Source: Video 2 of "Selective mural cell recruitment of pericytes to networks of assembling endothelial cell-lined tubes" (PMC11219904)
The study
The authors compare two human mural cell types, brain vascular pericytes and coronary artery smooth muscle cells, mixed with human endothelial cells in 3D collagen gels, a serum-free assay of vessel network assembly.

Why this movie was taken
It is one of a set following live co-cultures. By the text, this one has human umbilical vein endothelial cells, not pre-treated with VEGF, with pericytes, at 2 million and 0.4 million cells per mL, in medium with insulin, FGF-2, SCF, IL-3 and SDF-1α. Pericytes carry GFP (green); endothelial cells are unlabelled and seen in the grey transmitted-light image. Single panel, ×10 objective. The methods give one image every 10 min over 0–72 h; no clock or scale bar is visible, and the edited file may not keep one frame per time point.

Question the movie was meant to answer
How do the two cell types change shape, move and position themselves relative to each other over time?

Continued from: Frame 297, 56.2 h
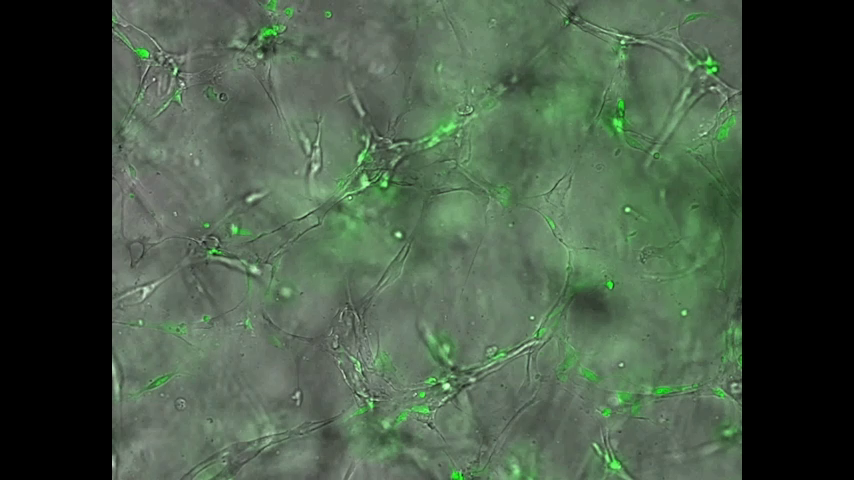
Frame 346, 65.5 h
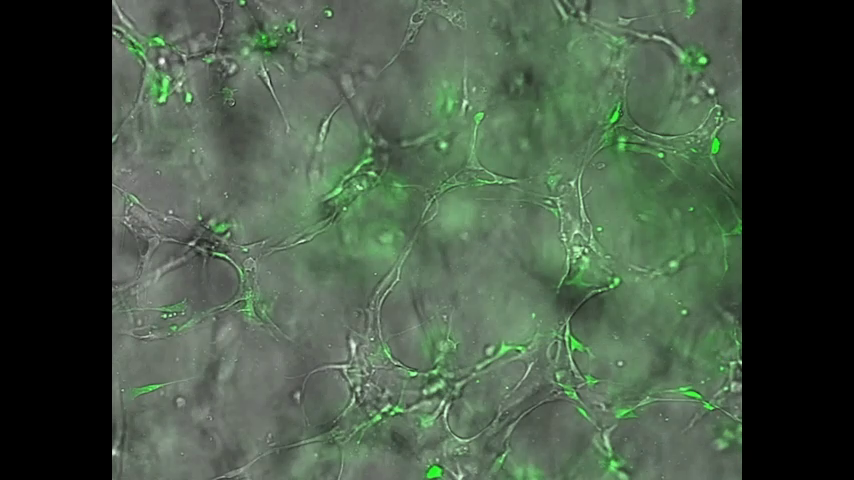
The endothelial cells are reinforcing some loop walls while losing or distorting others, so the plexus is still not fixed. The thread left from the neighbouring strand breaks up and is gone by 60.8 h, while the central loop around it is sharp, so this is real regression. On that loop, the slender left limb reads as continuous and double-edged by 57.8–60.8 h and keeps that form at 64–65.5 h. This supports a tube, though a lumen is unproven. The loop's smooth crown instead draws into a pointed, webbed junction, and its right shoulder thins to fine strands by 64 h, probably through actomyosin tension and rearranged adhesions. The right limb gains a branch toward the upper right network by 64 h, but by 65.5 h its lower end tapers away from the cord below, suggesting detachment, although depth could contribute.

A knob-ended pericyte anchored at the crown reaches into the gel, consistent with traction or searching. At lower left, pericytes line a curved wall from 57.8 h onward, so coverage persists there. The spindle-shaped pericyte nearby stays unattached.

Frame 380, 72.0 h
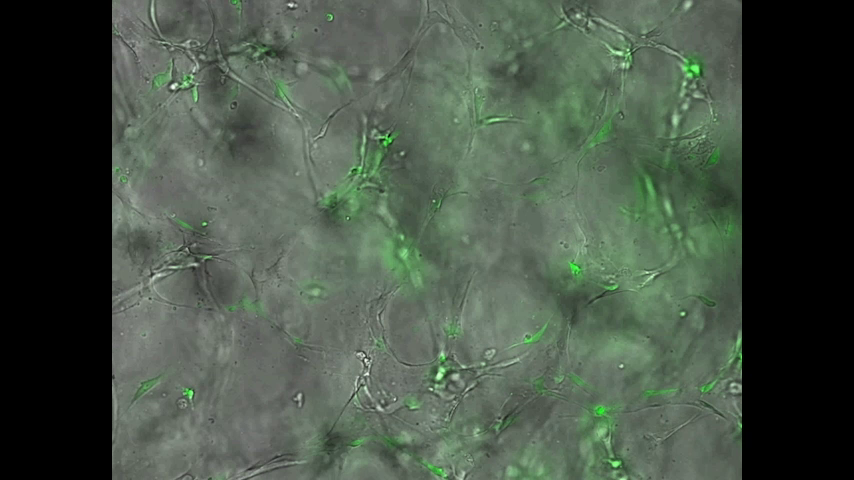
The endothelial plexus is still exchanging connections at the end of the assay, but the central loop is not simply lost. Its left limb and crown fade to fragments at 67.6–69.9 h, yet at 70.5–71.8 h the limb is again sharp, continuous and double-edged from the lower mesh up to a pericyte near the crown. Its fading at 72.0 h is therefore focal. The crown is thinner than at 66.3 h and its join to the limb is unclear, so that junction may have loosened. From the lower cluster, an endothelial process with a swollen body climbs into the loop after about 66 h and nearly spans it by 71.4 h, near the route of the strand lost earlier; reuse of an old matrix tunnel is possible.

The pericyte-rich cord nearby thins after 66.1 h and loses its clear link to the lower-left junction by 67.3 h, while its remaining part draws into a compact cluster, probably by adhesion failure and actomyosin recoil. The link's own middle had little GFP. Frayed strands reoccupy that gap by 70–71 h, and a slender pericyte stretches into it, perhaps starting repair.

Meanwhile an endothelial process from the upper-left cord meets a swollen neighbouring segment, forming a Y-junction by 70.9 h. Its lower limb straightens toward the cluster's base by 72.0 h, suggesting tension. Lumens remain unproven.

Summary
Endothelial cells build this plexus by probing, pulling on and probably proteolysing collagen, while mobile pericytes join them, probably drawn by endothelial PDGF-BB and HB-EGF. Both populations began at 0.0 h as dispersed, mostly round cells. Endothelial cells elongated and formed short cords by 9.1 h, linked them by 14.6 h, and made a branching plexus with loops by 26.6 h, without VEGF priming. Pericytes elongated over similar hours, and many lay along cords from about 24 h. Between about 28 and 46 h, endothelial cells broke some branches, reconnected others and merged meshes; by 45.8 h smooth, double-edged cords met at webbed, concave junctions, suggesting tension. Remodelling then continued without overall collapse: a new branch crossed the central gap by about 47.4 h, its neighbour thinned after 52.2 h and was gone by 60.8 h, and the central loop's left limb was still continuous at 71.8 h, although its crown had thinned. Pericytes remained, some on cords, some clustered and some alone in the gel. Focal shifts hid or exposed layers, so only repeated sharp views support gains or losses. Lumens were never proven.

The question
The movie answers this partly. Shape change is clear: round cells of both types at 0.0 h become endothelial cords and elongated or branched pericytes by 26.6 h. Relative position is fairly clear: by 26.6–45.8 h many pericytes lie along cords or at junctions, consistent with recruitment, but they cover them unevenly. Movement is clear for individual cells: pericytes left, rejoined and crawled along cords (14.6–31.0 h), one slid down a broken arch (29.1–30 h), and an endothelial cell detached, crawled away and returned (16.7–22.2 h). At 72.0 h, some pericytes still sit apart. The movie cannot show whether pericytes lie on the outer surface of true tubes, what attracts them, or whether they stabilise vessels. Changing focus, repeated frames (about one in four nearly copies the one before) and the lack of a matched control limit rates and causes.

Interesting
First, one strand lost its pericytes before it failed: they climbed toward the arch from 48.4 h, the strand was double-edged until 52.2 h, then a thread by 55.7 h and gone by 60.8 h. Pericyte departure might remove support, or both could follow from endothelial withdrawal. I am fairly sure of the order, unsure of the cause. Ablating pericytes on chosen strands, with basement membrane staining, would test this.

Second, cells seem to return to old routes: the detached endothelial cell came back to the same gap by 22.2 h, and a new process climbed near the vanished strand's path after about 66 h. Tunnels left in the collagen could guide them; in related cultures cells remodel within such tunnels without MT1-MMP (PMC9441561). My confidence is low. Imaging collagen with the cells, and blocking MT1-MMP late, would decide.

Third, meshes gave way to fewer, smoother, concave-edged cords by 45.8 h, the central crown was pulled to a point by 65.5 h, and a cord parted by 67.3 h as its remaining part drew into a cluster. Contractile tension may both consolidate and break the plexus. I am moderately confident. Laser cutting of cords, traction mapping and late, low-dose myosin inhibition could test it, ideally by targeting each cell type separately.

